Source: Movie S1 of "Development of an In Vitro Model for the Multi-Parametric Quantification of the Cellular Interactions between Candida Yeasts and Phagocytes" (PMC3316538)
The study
The authors mix Candida yeasts of three species with phagocytes (the J774 mouse macrophage line or human neutrophils) and follow both cell populations over time by fluorometry, flow cytometry and microscopy.

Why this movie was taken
To watch live the encounter that the other assays measure in bulk. J774 macrophages in a glass-bottomed dish were given live C. albicans (wild-type strain SC5314); the opening title card gives one macrophage per yeast (1M:1Y). The view is a single greyscale transmitted-light panel with no fluorescent marker visible. The general method is an inverted video-microscope at 37°C under 5% CO2, one recording every 2 min for 6 to 9 h, with 2 µm z steps over 14 µm. The paper gives differing durations for this movie (5 h in one place, 24 h in another), so its exact length is unsure. The frames shown have no clock or scale bar; the text across the image is a credit.

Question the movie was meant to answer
What happens to the macrophages and to the yeast cells when they are kept together, and when?

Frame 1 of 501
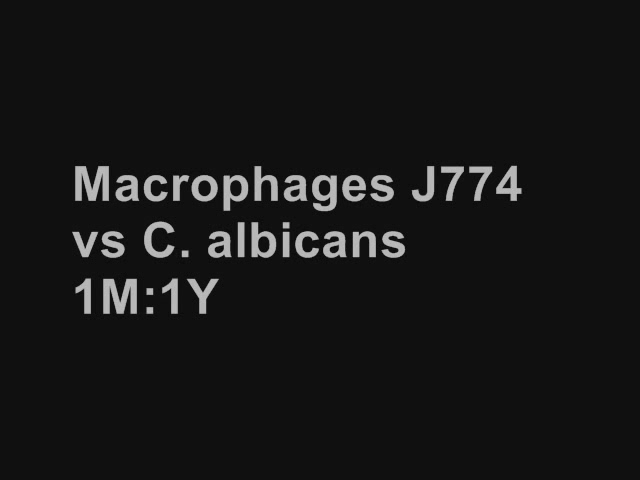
The system is a contest between J774 cells, a mouse macrophage line that crawls over glass and engulfs particles, and live Candida albicans, a fungus that can switch from budding yeast to filamentous hyphae. In other work, macrophages recognise the mannans and β-glucans of the yeast wall through receptors such as the mannose receptor and Dectin-1, push actin-driven membrane around the yeast, and seal it in a phagosome that then acidifies and fuses with lysosomes. C. albicans has a known counter-move: warmth, CO2 and the conditions inside the phagosome favour hyphal growth, which can stretch or pierce the macrophage, and the fungus can also trigger pyroptosis, an inflammatory form of host cell death.

The experiment asks which process runs faster, uptake and killing or filamentation and escape. At one macrophage per yeast, the phagocytes are not outnumbered at the start, but yeast left uneaten could multiply, and uptake need not be even from cell to cell.

The cells' state cannot be read yet, because this frame is only the title card naming the two partners and their ratio. Whether any yeast are already bound, engulfed or germinating must wait for the first image of the culture.

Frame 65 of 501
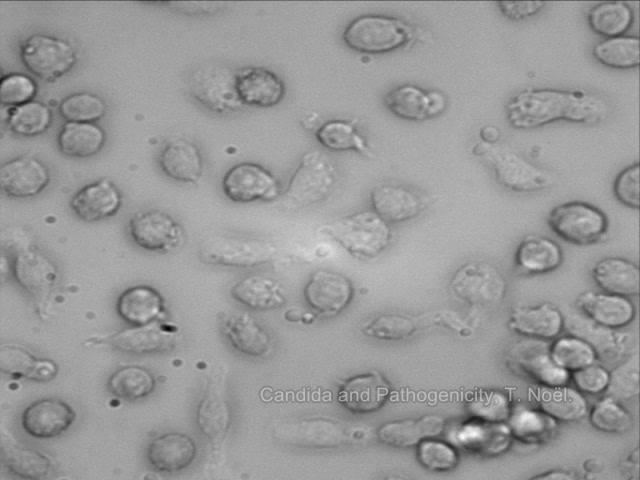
The macrophages are alive and foraging, and the fungus still seems to be mostly in its yeast form. Many J774 cells remain round and loosely attached, while others have flattened into long, thin shapes with trailing tails, the form of a cell whose actin cortex is pushing a front and dragging a rear. Some are heaped together.

The probable yeasts are smooth, round bodies about a third of a macrophage's width. One lies at the tip of an elongated macrophage, another is pressed against a rounded one, and a thin macrophage extension reaches toward a third. This fits capture, but a still cannot separate binding from engulfment. A free pair probably represents a mother and bud, so uneaten yeast may be multiplying.

Far fewer yeasts than macrophages are clearly visible despite the 1:1 mix; probably some are already inside granular cells or out of focus. No clear hypha is visible, so filamentous escape is not yet evident.

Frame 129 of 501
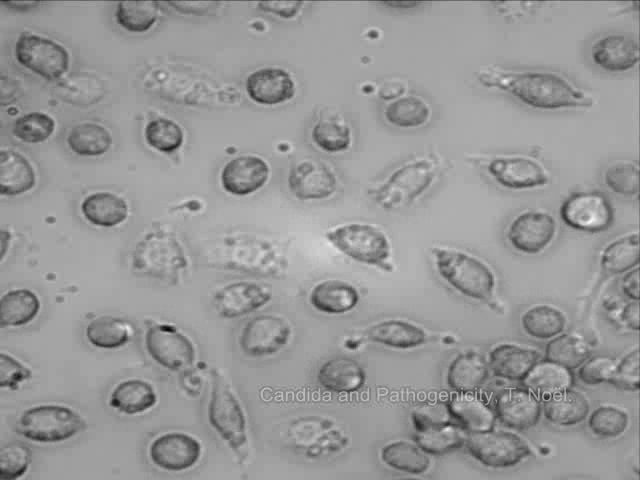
*Candida* reaches the macrophages in two waves, and the macrophages take most of the first wave quickly. Early in the interval a dozen or so free bodies, some in mother-bud pairs, settle into focus among the macrophages, and within a few recordings most have gone from the open spaces. One macrophage near the clump extends a ragged front toward a budded pair. A bright body then lies at that edge, and soon the pair is gone and the same end holds rounded inclusions. This sequence fits actin-driven capture; in other work J774.1 cells engulf wild-type *C. albicans* in about 7 min after contact (PMC3305454). Drift out of focus could also remove a yeast.

By now several macrophages, especially flattened ones, hold multiple round inclusions. These are probably phagosomes, some with yeast, though empty vacuoles look similar here. Other macrophages show few, so loading appears uneven.

Near the end a second group of yeasts arrives and is not yet taken. One of them, lying just beyond a macrophage at the left, develops a thin straight process, an early germ tube if it is not a macrophage strand. No long hypha or macrophage lysis is evident.

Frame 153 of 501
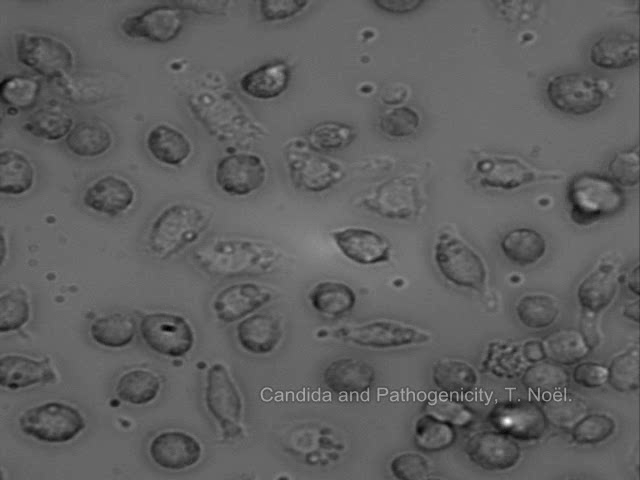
Phagocytosis continues, but one macrophage now seems to be dying. At the clump's edge, a fairly smooth cell roughens, then becomes tightly knobbly and stays that way, with a small round body beside it. This lasting change fits apoptotic blebbing, in which actomyosin contraction pushes membrane out as the cortex weakens. Pyroptosis induced by *Candida* is another possibility, but there is no marker to separate them, nor visible yeast to show that the fungus caused it. No hypha emerges from the cell, so piercing is not evident.

The yeast with the thin process is captured early: the macrophage below it pushes a ragged extension over the spot, and the yeast is no longer separate as the cell draws back together. A short germ tube therefore did not prevent capture here, though covering and engulfment look alike. The elongated macrophage with a body at each end also stretches out early on, and one of the bodies soon stops being distinct, consistent with uptake. Elsewhere, several yeasts of the second wave stay put in the gaps between macrophages, so clearance is incomplete.

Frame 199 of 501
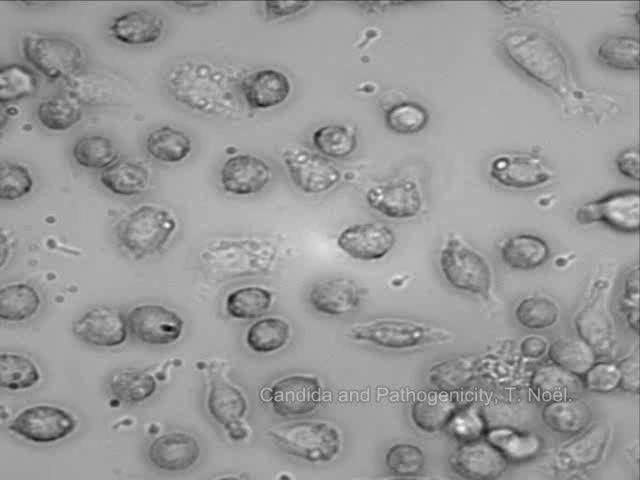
The uneaten *Candida* are now switching from yeast to filamentous growth. Several free round bodies stay in place between macrophages and put out thin, straight processes. Near the upper edge, two settled yeasts start round: one grows a clear tube, the other only a short stub by the end. Another, near the left-hand macrophages, first comes into view already bearing a tube, which then lengthens to a few cell diameters. This fits germ tube formation, in which actin and the polarisome focus secretion and wall building at one tip. In other work, 37°C and CO2 promote it through cAMP-PKA signalling and Efg1. The tubes differ in length, so germination is not synchronous. Some of the pairs I read as mother and bud may have been early germ tubes.

Uptake probably continues: the remaining body at the tip of the spindle-shaped macrophage disappears early, though detachment would look the same. The blebbed macrophage spreads and loosens into coarse fragments without recovering, supporting death. No hypha clearly breaks out of a macrophage, so filamentation is visible only outside the phagocytes.

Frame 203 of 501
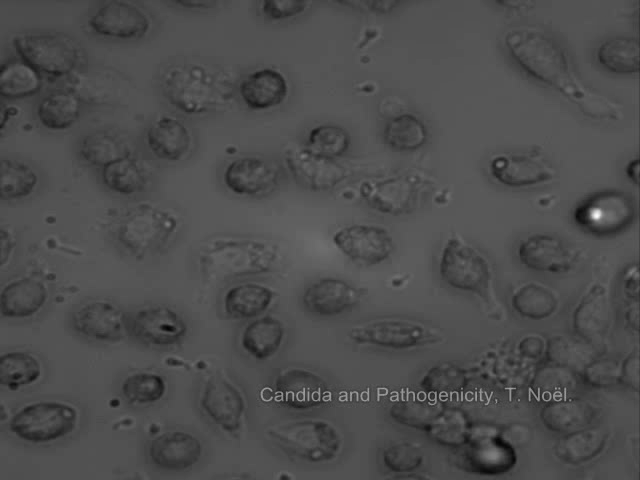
Macrophages are still hunting yeasts that have begun to germinate. Near the clump, a rounded macrophage moves about half its width onto a neighbouring *Candida* with a short bud or germ tube. The yeast is no longer separate, and the macrophage's leading side is now ragged, with dark bodies at its margin. This fits actin-driven capture and suggests that a short germ tube does not prevent it, though uptake cannot be told from overlap here. Not every contact ends this way: in the lower left, the macrophage that had stretched to a germinating yeast draws in and rounds up, leaving the yeast outside.

The long germ tube near the left-hand macrophages and most other free yeasts have barely moved or lengthened. The culture has advanced by only one recording, so macrophage crawling outpaces hyphal tip growth over this step. The illumination and focus change abruptly, so altered brightness and granularity say nothing about cell health. The fragmented macrophage shows no recovery, and no hypha is seen piercing a phagocyte.

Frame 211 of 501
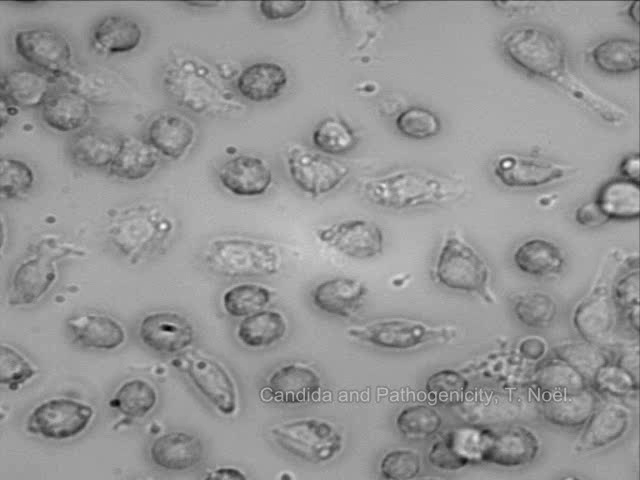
The macrophages are now pursuing filamentous *Candida* as well as round yeasts. At the left, the rounded macrophage below the long germ tube first pushes out a front, then reaches the yeast body and sends a narrow extension along the tube, which is now hard to tell from the cell's edge. This fits membrane advancing along the fungus by actin assembly, starting at the yeast end; in other work germ tubes are engulfed in any orientation, including yeast end first (PMC3305454). Complete engulfment cannot be told from wrapping or overlap here.

At the upper edge another macrophage arrives and begins to overlap the germinating yeast that lay nearest to it. In the centre, a macrophage spreads over the site of a budded or germinating pair, which is no longer distinct. In the lower left, the germinating yeast dropped by one macrophage is still outside, shifted slightly, between that cell and its neighbours.

Other short germ tubes away from macrophages barely change, so phagocyte movement still outpaces visible tip growth. Lighting and focus shift abruptly, so sharper inclusions do not prove new uptake. The fragmented macrophage stays broken up, and no hypha visibly emerges from a phagocyte.

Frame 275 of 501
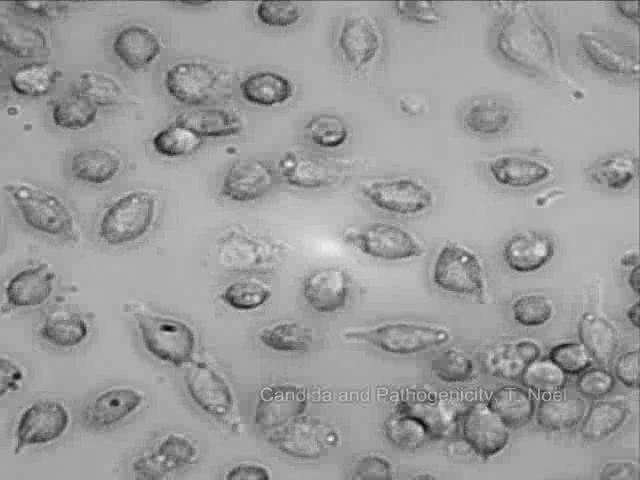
The macrophages are capturing germinating *Candida* one by one, while those they miss keep filamenting. In the lower left, one moves down onto the germinating yeast its neighbour had dropped. In the centre, the wedge-shaped macrophage throws out a corner to a yeast bearing a short germ tube; the yeast disappears and the cell draws back into a compact shape. Near the upper edge, another reaches down to a germinating yeast, then retracts, leaving the spot empty. Reach, contact and pull-back fit actin-driven capture followed by actomyosin retraction, and make drift a weaker explanation. On the right, an uncaptured yeast slowly extends a longer, curved germ tube close to a macrophage.

The macrophages also proliferate: a large round cell in the lower left rounds up, becomes two-lobed and separates into two smaller, smooth cells, as in mitosis and cytokinesis.

The spindle-shaped macrophage above the clump, which had probably eaten yeast earlier, develops a straight, stiff process at one end. The distance from its tip to the vacuole at the opposite end grows by about a quarter once the process is clear. This could be a hypha stretching its host from inside, or a retraction fibre. The blebbed macrophage contracts into a tight cluster, and no hypha clearly breaks out.

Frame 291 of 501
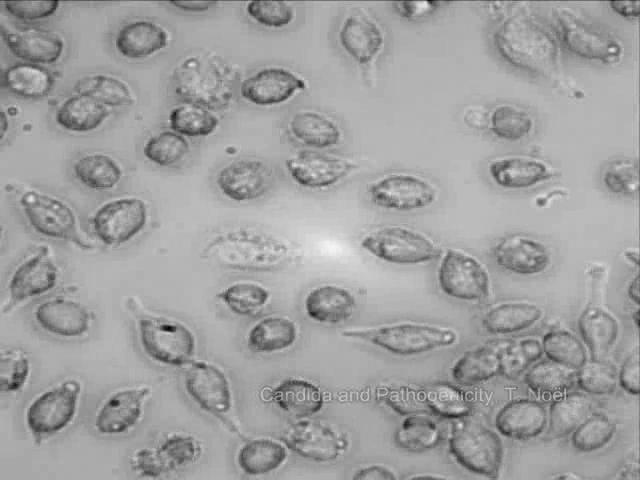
Two sister macrophages now die together, while the visible fungus advances little. In the lower left, the two smooth cells left by the recent division roughen at almost the same moment and become tightly knobbly, then stay so. This fits apoptotic blebbing, and the shared timing suggests a cause inherited by both daughters, such as a faulty mitosis or divided cargo, rather than separate accidents. No hypha is seen in either, so a fungal cause is unproven.

Left of the older blebbed macrophage, a neighbour crosses the gap, stretches and presses against the fragments. This could be the start of efferocytosis, in which macrophages recognise exposed phosphatidylserine on dead cells and engulf them, but the fragments remain distinct, so it may be only crowding. Near the upper left another macrophage becomes coarse and loses its firm outline, which could be flattening.

The curved germ tube on the right barely lengthens, and the adjacent macrophage still does not take it. The stiff process on the spindle-shaped macrophage stays straight and the cell lengthens a little more. No hypha visibly breaks out.

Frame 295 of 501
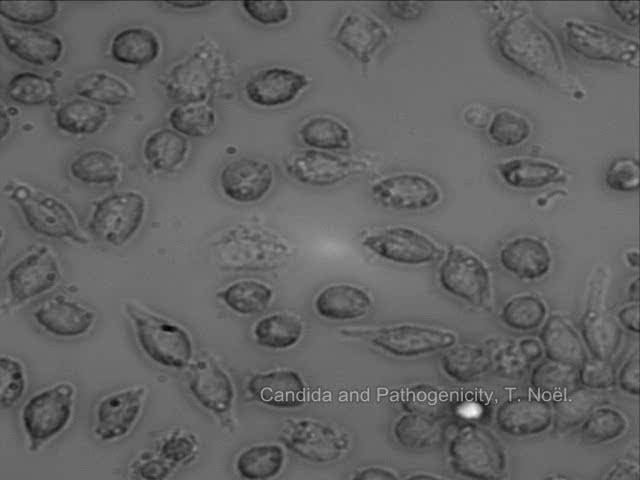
The macrophages keep remodelling while the visible fungus stays almost still, so only a short time has probably passed. In the lower left, the spindle-shaped macrophage loses the thin tail that reached a round neighbour, consistent with actomyosin retraction. At the upper edge, a tailed macrophage spreads into an angular shape, and an oval one beside the clump rounds up.

The coarse macrophage in the upper left now extends a ragged margin away from its neighbour. This favours a flattened, spreading cell over the death I considered earlier. The paired knobbly clusters in the lower left persist, which strengthens the case for blebbing there. The neighbour of the original blebbed macrophage has not engulfed it, so efferocytosis remains unproven.

A highly refractile body appears in the clump, possibly a macrophage rounding up or a cell lying above the others; a focus and lighting change prevents calling it death. The curved germ tube remains free beside its macrophage, and no hypha visibly breaks out.

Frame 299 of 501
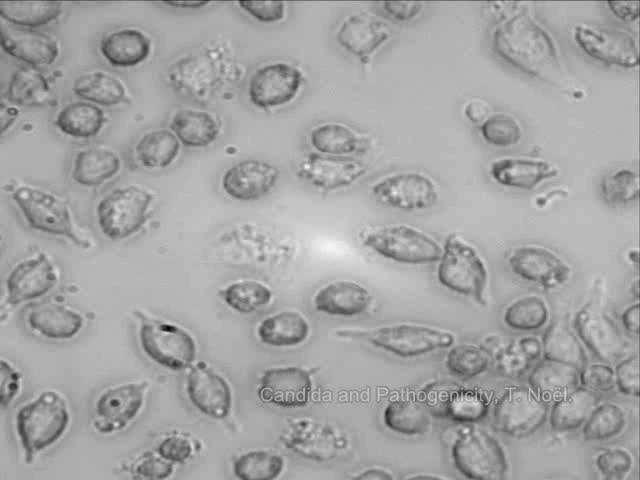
The macrophages go through another round of crawling and reshaping, while the visible fungus hardly grows. On the right, a round macrophage lengthens and pushes out a knobbly edge, consistent with actin-driven protrusion. In the clump, a tall macrophage shortens its broad extension to a thin strand as its body widens, probably by actomyosin retraction. In the upper left, a macrophage leaves the coarse, spread cell and moves against another neighbour.

The neighbour pressed against the blebbed macrophage has rounded up and drawn back slightly, leaving the fragments in place. This weakens the case for efferocytosis there. The knobbly pair in the lower left persists without recovering.

The very bright body in the clump now looks cell-sized, with dark edges and a bright centre. A rounded macrophage above the others is likely, perhaps in mitosis or detaching, though focus and lighting also changed. The curved germ tube remains free beside its macrophage, and no hypha visibly breaks out.

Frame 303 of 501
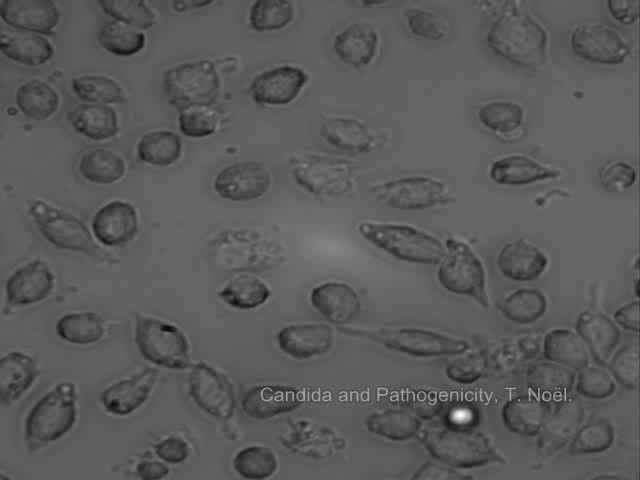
A second kind of damage begins: the spread macrophage beneath the caption, which had held round inclusions within a continuous outline, now loses that outline and looks like separate coarse pieces. It may be lysing, although focus and lighting also changed in this step. Its neighbours keep smooth edges, so the change is not only optical.

Elsewhere the macrophages take another step of crawling and reshaping. In the upper right, the tailed macrophage pulls in its long tail, consistent with actomyosin retraction. The spindle-shaped macrophage above the clump shifts its body away from its straight process, so the whole cell is drawn out longer and thinner. That fits either a stiff hypha inside it or a cell pulling on an attached fibre.

The macrophage beside the curved germ tube smooths into a teardrop without taking it, and the tube barely grows. The coarse cell in the upper left now shows a firmer outline, favouring living spreading over death.

The bright body in the clump has become a compact sphere, so rounding for mitosis, detachment or death all remain possible. The older fragments persist.

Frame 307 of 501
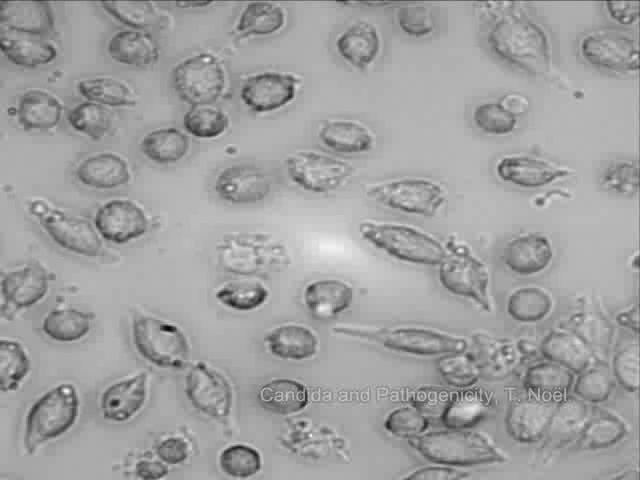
A macrophage has probably been ruptured by a hypha. Beneath the caption, the cell that lost its outline is now a heap of coarse, separate pieces, and a short, straight, blunt rod projects beyond them. A rod that stays straight while the cell around it collapses is more like a walled hypha than a membrane fibre. Turgor-driven tip growth could have torn the cell; in other work *Candida* also kills macrophages by pyroptosis and the toxin candidalysin (PMC6189146), which look alike here.

Other macrophages keep probing and retracting. In the upper right, the tailed macrophage sends a thin process out again where it had just withdrawn one. In the upper left, an angular macrophage rounds up, and one above the caption draws in its elongated end, consistent with actomyosin contraction. The bright sphere in the clump becomes a larger, elongated body without dividing, which suggests reshaping or respreading. At the right edge, a round macrophage turns coarse and knobbly; ruffling or early blebbing could each explain this.

The curved germ tube remains free beside its macrophage and barely grows. The older fragmented cells persist without recovering or being cleared.

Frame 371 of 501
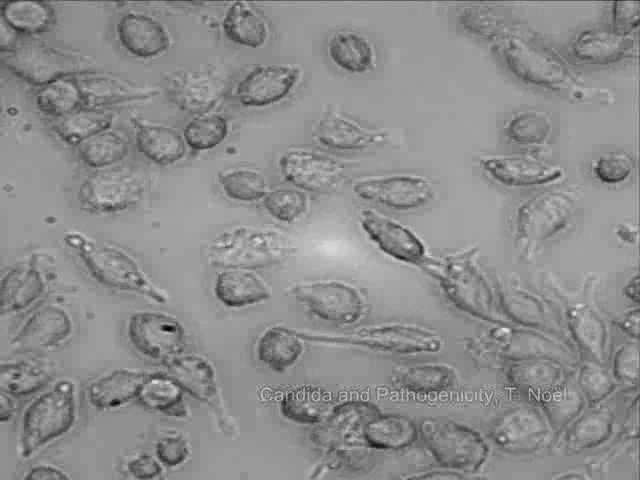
Hyphae are now outgrowing the macrophages that ate yeast. Beneath the caption, the rod in the collapsed cell becomes long and distinct, runs straight through the debris and persists as neighbours pile on, which supports a hypha released by lysis; efferocytosis or crowding could explain the pile. The process on the spindle-shaped macrophage lengthens into a long rod with the cell stretched along it: from tip to opposite vacuole it grows by about a fifth, to twice its early length. In the centre, thin parallel rods appear between a compact macrophage and its neighbour. In other work, host cells stretched along a partly engulfed hypha can stay viable (PMC3430864).

The macrophages still capture what is exposed. On the right, the round cell below the curved germ tube pushes a ragged front to it, crawls over it and flattens; the tube is no longer distinct. The teardrop-shaped neighbour had long been closer without taking it.

Left of centre, a rounded macrophage becomes constricted, blebs at its surface, and resolves into two smaller cells joined by a thin strand. This fits cytokinesis, expected in a proliferating line, with abscission not yet complete. The clump's cells spread into long shapes.

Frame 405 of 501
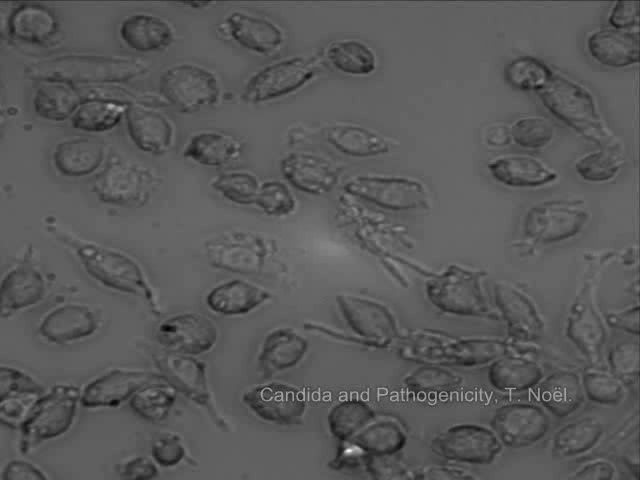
The fungus is escaping from another phagocyte. In the centre, a compact macrophage first stays whole while two straight, stiff filaments become distinct at its lower end, one reaching the neighbouring macrophage. Its surface then roughens, and the cell finally falls apart into coarse pieces, leaving the filaments in place. Their persistence favours hyphae over retraction fibres. Turgor-driven tip growth may have torn the membrane; in other work, *Candida* also kills macrophages through candidalysin and pyroptosis (PMC6189146), which this movie cannot distinguish.

Below, a macrophage backs away from the long rod, whose blunt end stays put, as a hypha would. The spindle-shaped macrophage stretched along its other end becomes knobbly, and another macrophage moves onto the rod without covering it.

The two daughter cells left of centre stay linked by their thin strand through most of the interval, and at its end the link broadens, so they have not separated. Many macrophages still crawl, so death is patchy. The final darkening is global, so it says nothing about viability.

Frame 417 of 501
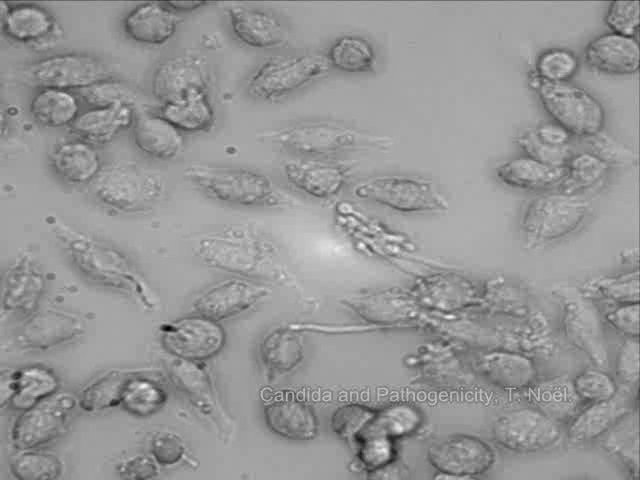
The fungus keeps pushing out of the macrophage pile, and the host cell at its base breaks up. The long rod stands clear over a greater length, and its blunt end advances slightly toward the macrophage at the left, which touches it, draws back, then touches it again without engulfing it. Tip growth probably contributes, but the rod also swings and the macrophages shift, so not all of this is elongation.

At its other end, the knobbly spindle-shaped macrophage breaks into coarse, beaded pieces, while an elongated neighbour lying alongside keeps its outline. The damage is centred on the probable hyphae, which favours fungus-linked lysis, by piercing or toxin-driven death. It begins before the final brightness and focus change. The collapsed central macrophage condenses into beads, while its filaments persist and swing across the neighbouring cell.

Left of centre, the two daughter cells merge back into one elongated cell, some 20 recordings after the furrow appeared. This fits failed cytokinesis. In other work about a third of J774.1 divisions fail with live *C. albicans*, against about 1% without it, and hyphae then span both daughters (PMC3430961). No hypha is clearly seen across this pair, so overlap of two cells is not fully excluded. Farther away, macrophages still crawl and regroup.

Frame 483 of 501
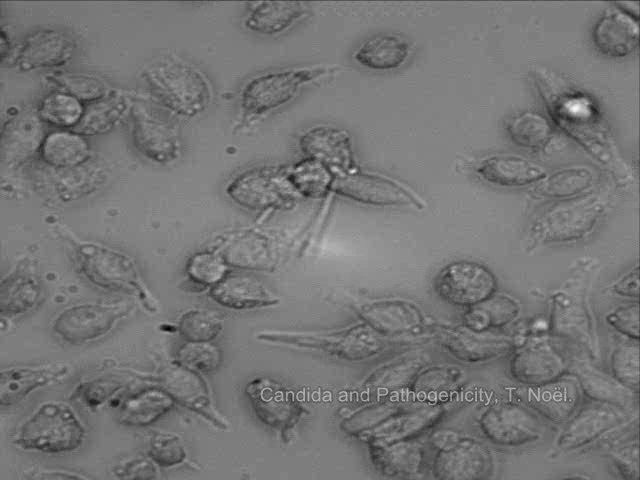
The surviving macrophages are converging on the exposed fungus, but they still cannot contain the hyphae. In the centre, neighbours on several sides press around the beaded remains of the collapsed macrophage, which shrink to a few compact bodies among them. This fits efferocytosis, perhaps with capture of the hyphal bases, though crowding could hide the debris. The straight filaments swing from one side to the other as the cells gather, probably pulled by them, yet remain stiff and protruding, which strengthens the case for hyphae.

At the long rod, the macrophage repeatedly touching its free end later appears to move along it. A cell now sits midway with the tip sticking out, consistent with frustrated phagocytosis, in which the target is too long for the phagosome to close. The tip lies only slightly farther out, so growth is hard to separate from displacement.

In the pile, the intact elongated macrophage slides over the place where its neighbour broke up, so most outlines there now look smooth, while beaded debris persists at the far side. Lysis was real but local. In the lower pile, other macrophages become drawn out in parallel along several straight rods, probably more hyphae.

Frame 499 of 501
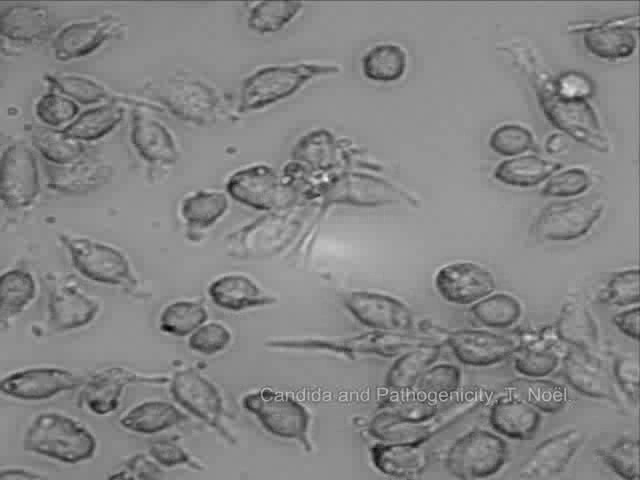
The hyphae remain uncontained at the end of the encounter, although most macrophages are still moving. In the centre, the compact body among the converging macrophages breaks up into small, refractile beads instead of disappearing, so my efferocytosis reading now looks too strong; continued disintegration fits better. The straight filaments persist there, and another thin process becomes distinct on the far side, possibly a further hypha. A macrophage stretches along the filament bases, consistent with incomplete engulfment.

The long rod's tip does not advance, so its earlier small gain was probably displacement as much as growth. A short straight rod projects from a macrophage beside the lower pile, and others lie against macrophages at the upper edge and in the upper-left group; these are probably hyphae, uncovered or moved into view.

Elsewhere, macrophages separate and round up or become spindle-shaped. Smooth outlines and continued crawling suggest many survivors, but not whether they have killed their cargo.

